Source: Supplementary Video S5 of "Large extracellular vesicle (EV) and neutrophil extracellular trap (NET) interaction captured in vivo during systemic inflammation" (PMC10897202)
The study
The authors use spinning disk confocal intravital microscopy in living, anaesthetised C57BL/6J mice to study large extracellular vesicles (EVs) and neutrophil extracellular traps in blood vessels, in health and during systemic inflammation caused by bacterial lipopolysaccharide (LPS).

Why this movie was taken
It follows neutrophil-derived EVs in the liver sinusoids of mice with endotoxemia (LPS 1 mg/kg, intraperitoneal; hours after LPS not stated for this movie). PE-conjugated anti-Ly6G antibody, injected via the jugular vein, labels neutrophils (PMNs) and neutrophil-derived EVs, both red. In the liver analysis, Ly6G+ structures up to 3 µm were counted as EVs and larger ones as EV clusters or aggregates. Vessel walls are not labelled in this movie. The file opens with a text card; yellow arrows mark example EVs and some fragments are enlarged. Recorded at 20x for about 10-15 min per video; frame interval not stated and no clock confirmed. Scale bar 50 µm.

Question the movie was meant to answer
How do neutrophil-derived EVs behave over time within the liver sinusoids during endotoxemia?

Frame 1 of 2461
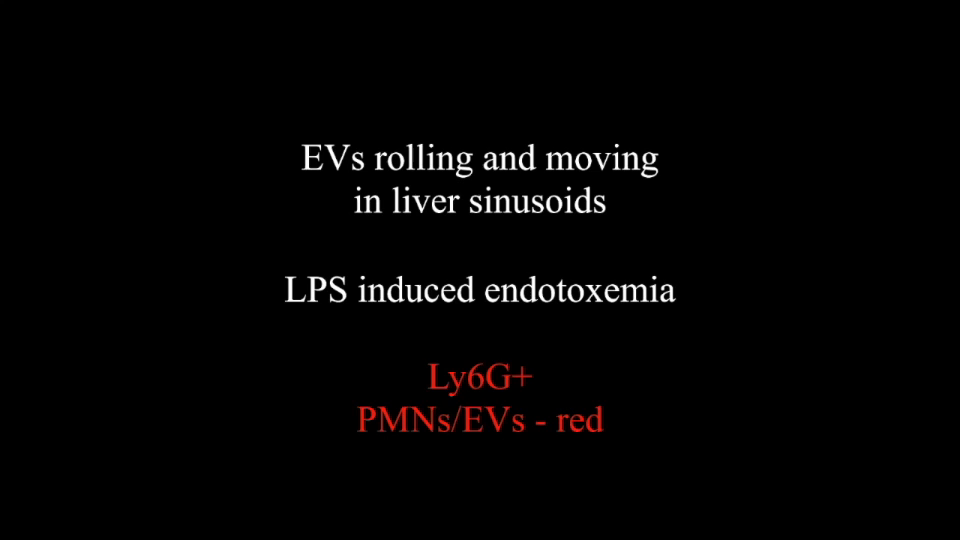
Liver sinusoids are narrow, low-pressure capillaries that carry portal and arterial blood between plates of hepatocytes toward the central veins. Fenestrated endothelium lines them, and Kupffer cells sit in the lumen, capturing particles from the slow flow. Sinusoids are about as wide as a neutrophil or narrower, so a passing cell must deform, and one that stiffens or adheres can stop. In other studies of endotoxemia, LPS sensed through TLR4 activates endothelium, Kupffer cells and neutrophils, and neutrophils lodge in sinusoids partly through CD44 binding to hyaluronan, with less dependence on selectin rolling than in venules. Activated neutrophils can also shed membrane as large vesicles, which keep surface proteins such as Ly6G.

Anti-Ly6G should therefore report both whole neutrophils and their EVs, with size separating them: structures up to 3 µm count as EVs, larger ones as clusters or aggregates. The label marks neutrophil membrane origin, but not a vesicle's contents or the vessel wall, so sinusoid paths must be inferred from motion.

The movie asks whether these EVs flow, roll, stick or aggregate. This frame shows only the title card, which announces rolling and moving EVs; no tissue is visible, so the liver's state cannot yet be judged.

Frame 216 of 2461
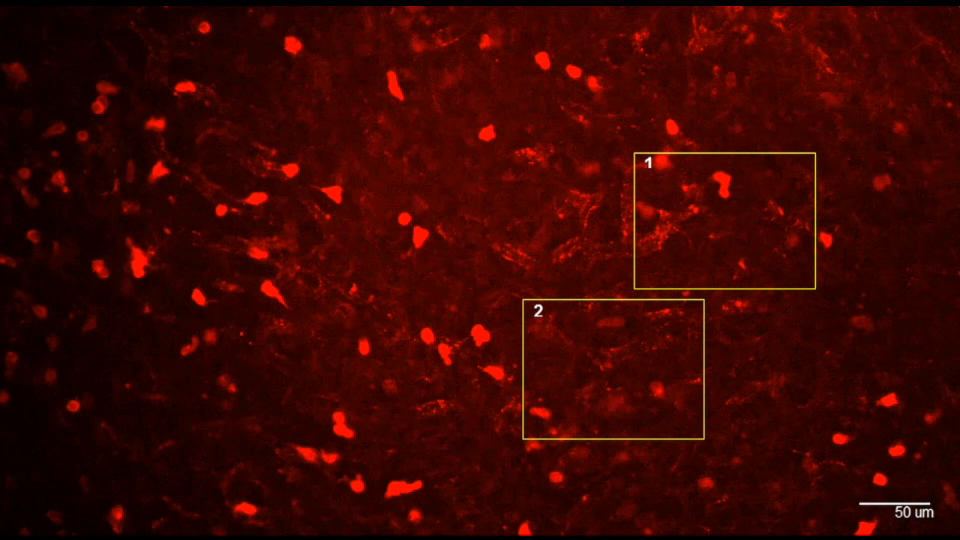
The endotoxemic liver holds many neutrophils at once. Dozens of Ly6G-bright bodies about 10 µm across are scattered through the field, some round, others elongated or wedge-shaped, as expected of cells squeezed into or spread within narrow sinusoids. This fits the neutrophil sequestration known from other LPS studies, but one still view cannot separate arrested cells from passing ones, and there is no healthy liver here for comparison. The dimmer, blurred cells probably lie in deeper sinusoids.

Between the neutrophils, much smaller Ly6G-positive dots gather in short curved or branching strips. Several strips look like paired rows a few micrometres apart, about a sinusoid's width, so this material probably lies along the vessel lining. Many dots are in the EV size range and may be neutrophil vesicles held by endothelium or Kupffer cells. Antibody captured by those scavenger cells could look similar. The two boxed regions both contain neutrophils and such dots; rolling or flow remains to be shown.

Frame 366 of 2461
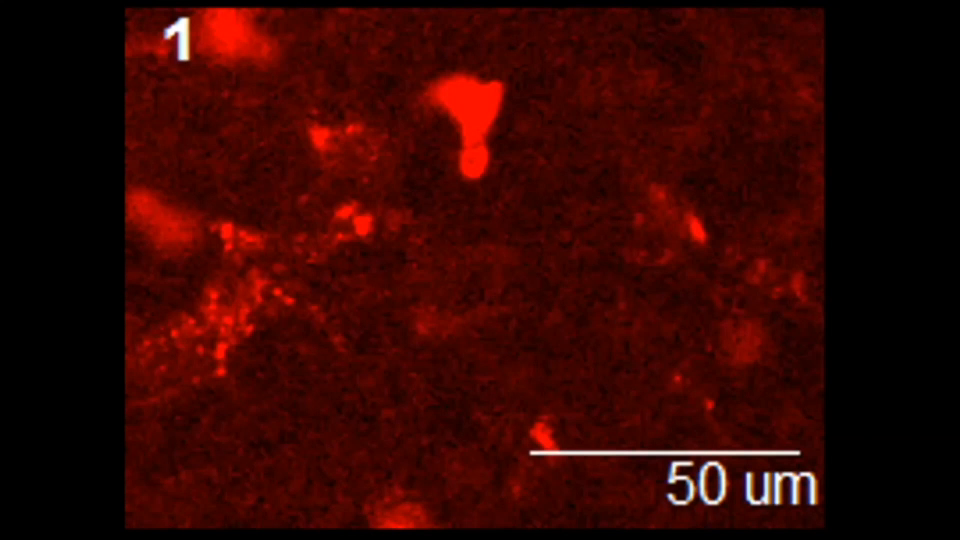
Many neutrophils in these inflamed sinusoids are crawling rather than simply lodged. On the side with the densest neutrophils, one cell advances about 25 µm while another travels a similar or greater distance the opposite way, both repeatedly changing shape. Slow, opposed, shape-changing movement fits actin-driven migration along endothelium better than passive flow, though sinusoids can themselves run in different directions. Another neutrophil hardly moves, so arrested and migrating cells coexist.

The dotted strips largely keep their place while neutrophils move around them, supporting Ly6G-positive material bound to the lining or held by Kupffer cells. In enlarged region 1, they resolve into granules mostly 1–3 µm across, within the EV range, plus larger clumps.

The neutrophil there has a roughly 5 µm bulb on a narrow neck, still attached: perhaps a uropod, or budding membrane. Its shape resembles the cell's earlier form, so this enlargement probably replays earlier footage. Neither shedding nor EV rolling is established yet.

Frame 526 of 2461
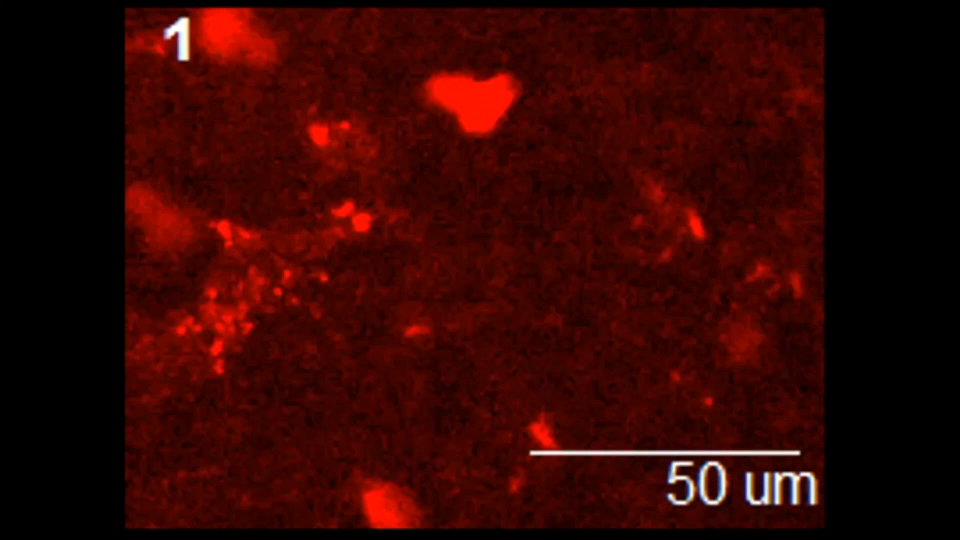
The clearest EV event here is a linked pair of particles travelling through a probable sinusoid. Two compact Ly6G-positive dots, each about 1.5–2 µm across and 6–8 µm apart, enter together, pause near a stationary dot, then move on quickly past it, covering more than 20 µm before they are lost. A thin strand joins them and their spacing hardly changes during the pause, so this is probably one fragment with two swellings or two tethered EVs, not one particle caught twice. Stop-and-go motion fits brief adhesion to the lining followed by release into flow; rotation is not resolved.

A second EV-sized dot appears abruptly at the edge of the granular cluster and stays, and a fine thread about 8 µm long links it to the cluster for much of the interval. It is probably an arrested EV held by the lining, by other vesicles or by a Kupffer cell. The cluster itself keeps its place.

The neutrophil's bulb is drawn back in: its neck thickens, it merges with the body and the lower edge rises about 8 µm, with no fragment left behind. This fits a uropod retracted by actomyosin contraction, not budding.

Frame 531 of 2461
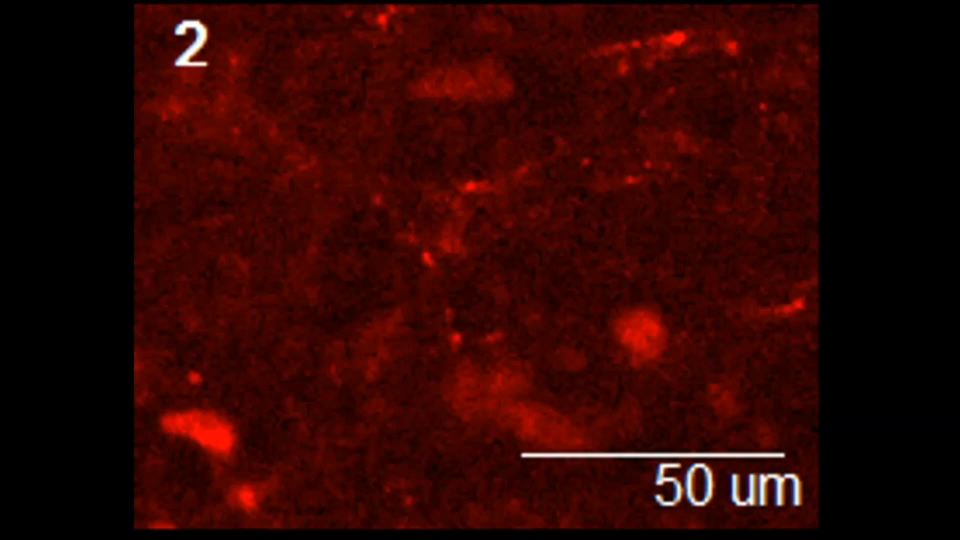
The view now moves to the second enlarged stretch of the same liver, so the differences from the last frame reflect a change of place, not a response of the tissue.

Here neutrophils share the sinusoids with sparser Ly6G-positive material. One compact cell is about 10 µm across, while another is stretched to about 14 by 7 µm, consistent with confinement or crawling. Dimmer, elongated bodies, one about 20 µm long, are probably neutrophils in deeper sinusoids, though a cell moving during exposure could also look drawn out.

Dots about 2 µm wide, within the EV range, lie singly or in thin lines, one roughly 25 µm long. Such a line could be EVs lodged along a sinusoid wall, a stretched membrane strand, or a particle smeared by flow. Near the elongated neutrophil sits one EV-sized dot, and a larger body of about 5 µm that would count as a cluster. Neither is visibly attached, and their origin and motion cannot be judged yet.

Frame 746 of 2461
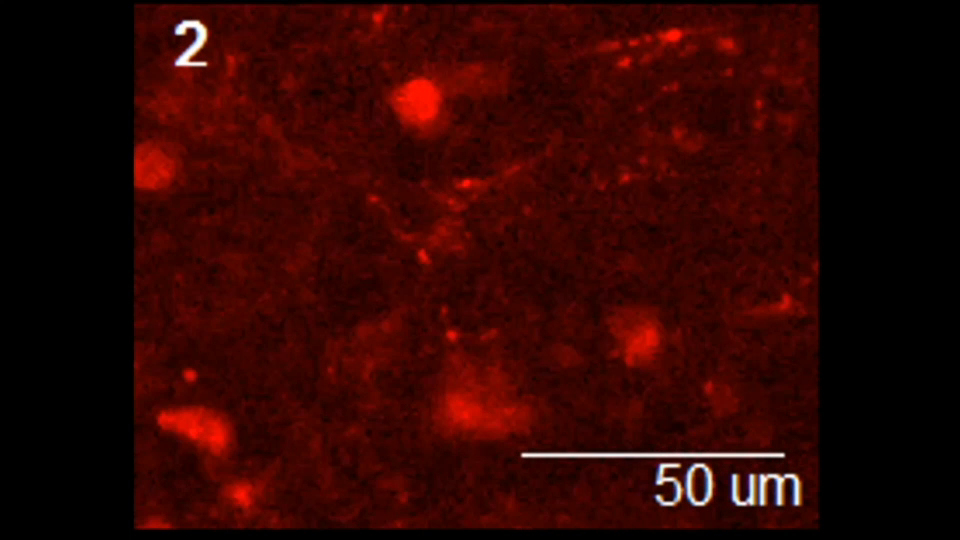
One EV now shows two speeds in succession: a fast passage, then slow travel along a line of held Ly6G-positive material. A bright particle about 2.5 µm across, which the authors mark, first appears beside a dotted line, then about 30 µm away at the end of a thin strand. There it slows, following the strand in steps of up to about 6 µm with pauses for at least 16 µm, and brightens the strand's branching hub before it is lost. That change from free passage to halting movement along the strand fits capture from flow followed by rolling or re-tethering on the lining. Rotation is not resolved, and the two fast positions could be different particles.

The dot and larger body beside the elongated neutrophil stay put, as do the dotted lines, so the earlier idea of flow-smeared particles now looks unlikely. They are probably tethered or captured.

Meanwhile a round neutrophil enters and travels about 25 µm in steps, passing a dim, stationary elongated body, while another edges into view more slowly. A deeper neutrophil contracts from an elongated to a compact form, as a crawling cell can.

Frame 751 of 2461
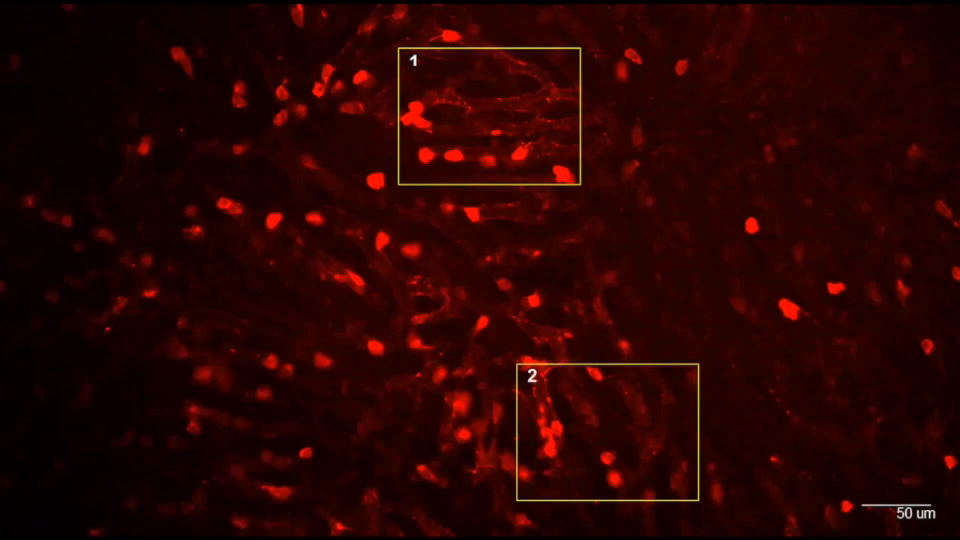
This appears to be another field of endotoxemic liver, so its differences from the last view show variation between sites, not a response over time. Here too neutrophils are retained in large numbers, unevenly: many on one side, few on the other. Several have a bright rim and darker centre, as expected for antibody bound to Ly6G on the cell surface.

In region 1, four neutrophils lie in a row about 20–25 µm apart, probably sharing one sinusoid, while others press into a clump about 20 µm across. Region 2 holds a similar clump with Ly6G-positive dots strung beside it. Such groups could slow local flow and help trap EVs, but that is a guess.

Fine, branching Ly6G-positive lines outline dark islands, probably hepatocyte plates. This strengthens the idea of signal along the sinusoid lining, either as adherent EVs or as antibody scavenged by endothelium. EV movement cannot be judged yet.

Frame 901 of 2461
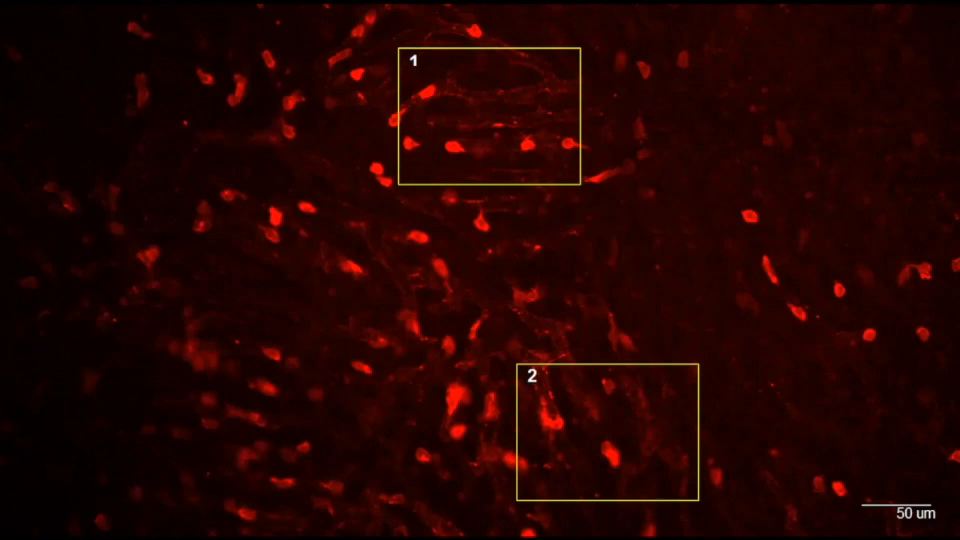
The neutrophil groups in this field prove to be temporary gatherings of migrating cells, so the earlier idea of clumps as lasting flow blockages is weakened. In region 1 the clump loosens: one cell draws out and heads along a neighbouring path before fading, probably into deeper tissue, while the other two separate. In the row below, the end cell moves about 12 µm outward with a tail behind it, and another tailed cell enters from the opposite end. The second cell barely shifts. Outside the regions, an elongated body resolves into two neutrophils about 35 µm apart, most likely overlapping cells parting, since mature neutrophils do not divide. In region 2, by contrast, two cells draw together.

Tapered tails fit uropods, trailing in crawling cells; one below region 1 stays attached, so no EV release is shown. Ly6G-positive strands and a bright streak in region 1 keep their place, consistent with wall-bound or captured material. No individual EV can be followed moving here.

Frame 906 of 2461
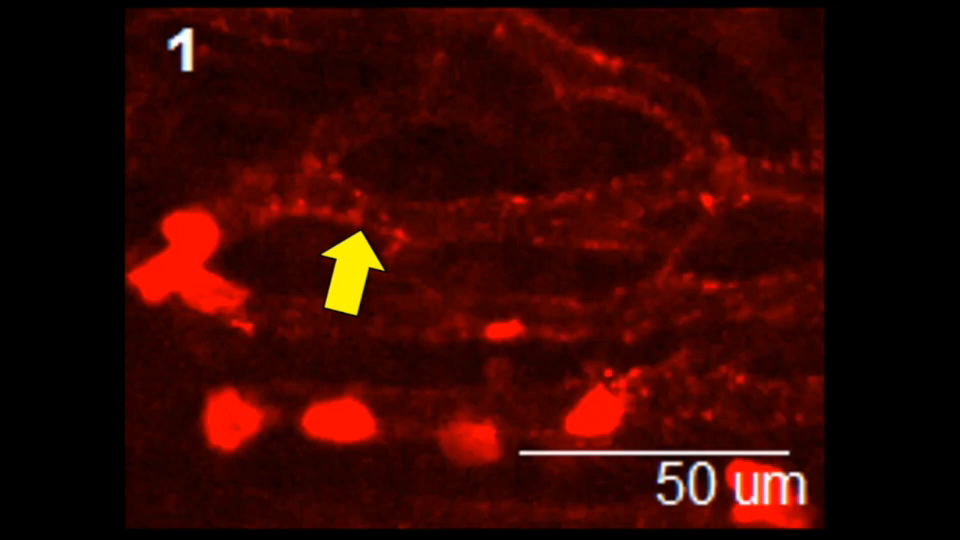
The Ly6G-positive lining signal in this stretch proves to be largely particulate, as expected if many small vesicles are held along the sinusoid walls. The enlargement resolves the fine lines into rows of dots roughly 1–2 µm across, within the EV range, and the authors mark one on the edge of a dark island, probably a hepatocyte plate. Two beaded edges run about 9 µm apart between neighbouring islands, a plausible sinusoid width. Continuous fainter signal between dots leaves room for antibody taken up by endothelium or Kupffer cells.

The bright streak, about 7 by 3 µm, would count as a cluster. Several dots sit against the fourth neutrophil in the row: it may have shed them, or be crawling past wall-bound material. A 3–4 µm tag at the clump's edge could be a uropod tip or a fragment.

The neutrophils are clumped again because this probably replays earlier footage, not because they regrouped. EV motion cannot yet be judged.

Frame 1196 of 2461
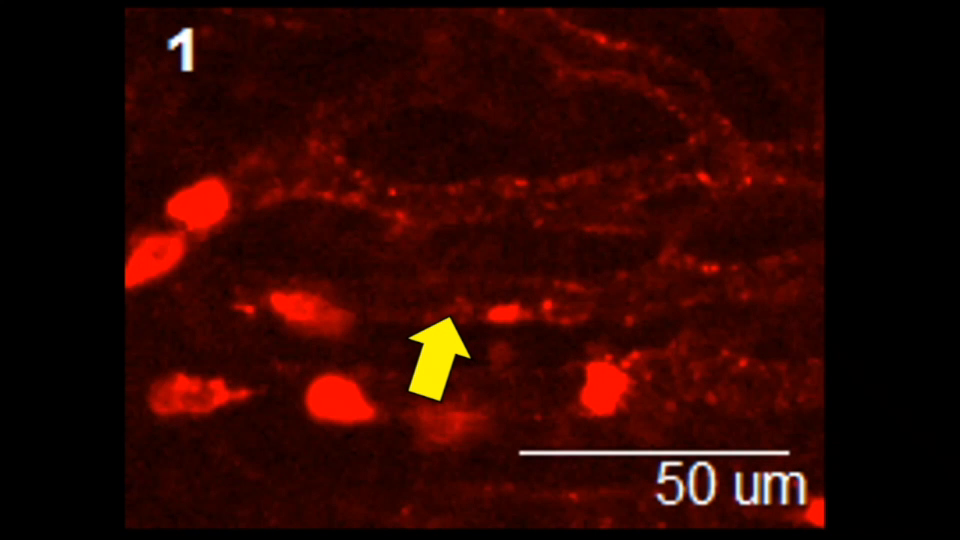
Two marked EVs show two ways of being held. The first, about 2 µm, is already by the island edge and shifts back and forth over roughly 4 µm, merging with the row of dots, moving out and returning several times, while a neighbouring dot keeps its place. A loose tether or repeated short-range adhesion fits this better than one-way rolling; a second particle overlapping in the row remains possible.

The second EV arrives late. It appears as a bright, slightly drawn-out particle on one side of the bright streak, then about 15 µm farther on, just past the streak, where it almost stops. That is what capture from flow would look like, beside material that was already lodged. The streak stays fixed, as an adherent cluster would.

Meanwhile a neutrophil leaves the clump by crawling along the neighbouring sinusoid for roughly 15–20 µm. The 3–4 µm fragment behind it looks newly shed but, allowing for a small tissue shift, sits where the tag lay before the cell covered it, so it was probably lodged already. The end cell of the row draws out to about 18 µm with its tail still attached, and the two remaining clump cells part.

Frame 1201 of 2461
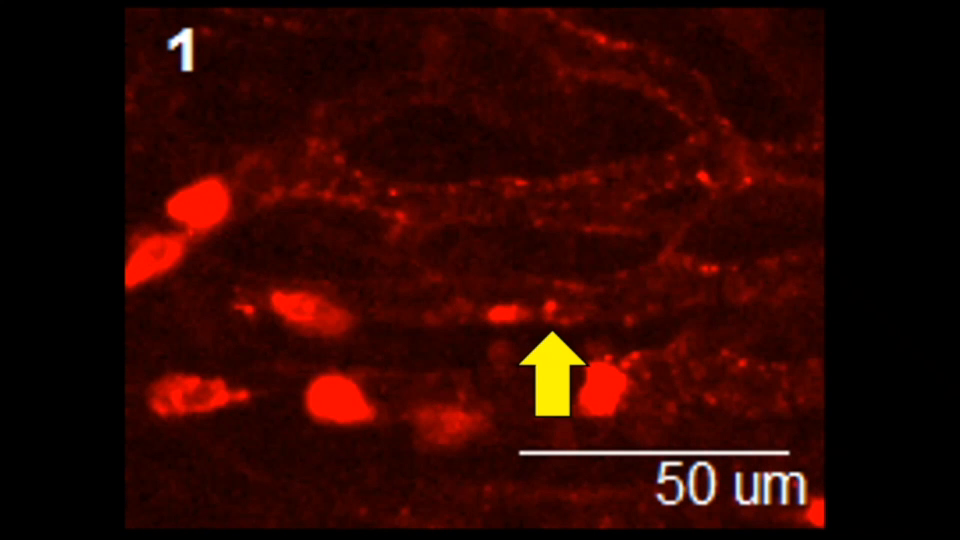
The newly arrived EV is now at rest: over this very short interval it keeps its place beside the bright cluster, as expected of a particle that has just adhered. The authors mark it. It is about 2 µm across and roughly 9 µm from the centre of the cluster, held on the lining, by a Kupffer cell, or against material already there.

The fainter, curved extension beside it is not a new strand: it follows a short row of dots that lay there before the EV arrived. The EV therefore seems to have settled among lodged particles, and such a patch could offer a sticky surface or slow the local flow; that is a guess.

The neutrophils keep their positions and outlines, since crawling would need longer to show. Whether this EV detaches or rolls must come from later movement.

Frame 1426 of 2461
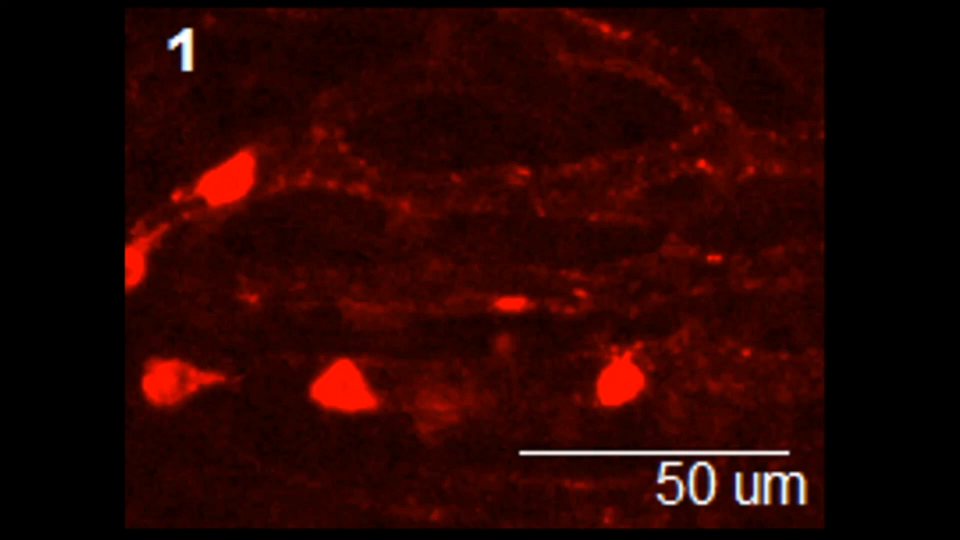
The marked EV makes one short, slow glide along its sinusoid and stops again. It holds its place at first, about 9 µm from the fixed cluster, then creeps smoothly to about 13 µm and stays there for the rest of the interval, dimming only near the end. The widening gap rules out tissue drift, and the particle can be followed throughout, so this is one moving body. Such slow creep between two halts fits an EV rolling or re-tethering on the lining better than free flow, though rotation cannot be resolved.

The two former clump neutrophils pull apart, one advancing and the other leaving the field. Thin, beaded Ly6G-positive strands now span the gap, with a 1–2 µm bead behind the advancing cell. These are probably stretched uropods or retraction fibres. In other work, migrating neutrophils leave vesicle-forming trails [PMC7806483], but no bead is clearly released here.

The crawling neutrophil fades, probably leaving the focal plane, while the fragment behind it stays put, supporting lodged material.

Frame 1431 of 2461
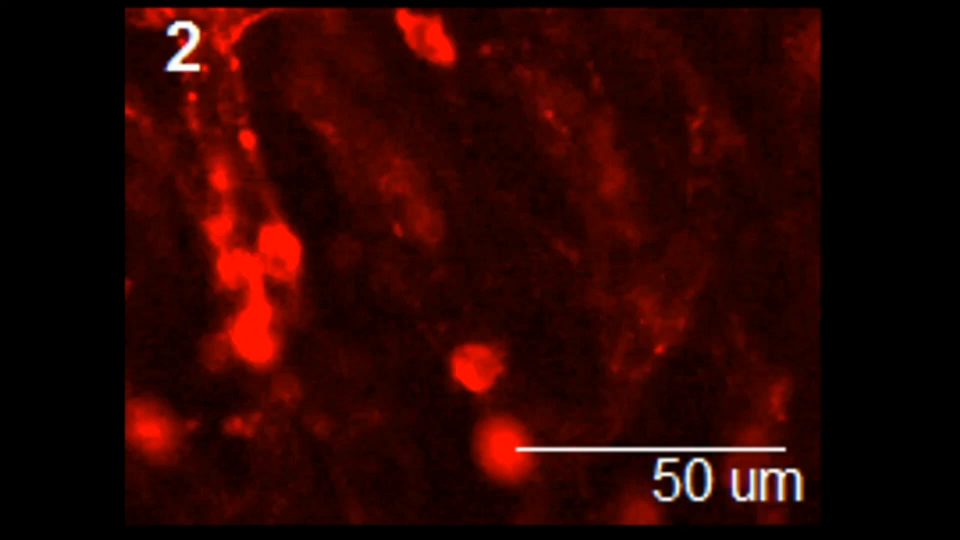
The view moves to the second enlarged region of the same field, so the differences show another stretch of sinusoid, probably replayed from earlier footage, rather than a new response.

Here neutrophils and Ly6G-positive fragments share one path. A compact neutrophil, about 8 by 11 µm, touches a dumbbell-shaped body about 22 µm long with a neck 3–4 µm wide. That could be one neutrophil squeezed or stretched while crawling, or two touching cells. Two beaded strands run into this group about 8 µm apart, a plausible sinusoid width, so they probably follow its opposite walls.

The beads range from 1–2 µm, within the EV range, to about 3–5 µm, which would count as clusters. The largest lie nearest the neutrophils, as expected if membrane is left behind by these cells or trapped beside them, but some may still be attached. Elsewhere, rounded neutrophils sit apart among only sparse dots, so the material is uneven. Shedding, rolling or flow cannot be judged yet.

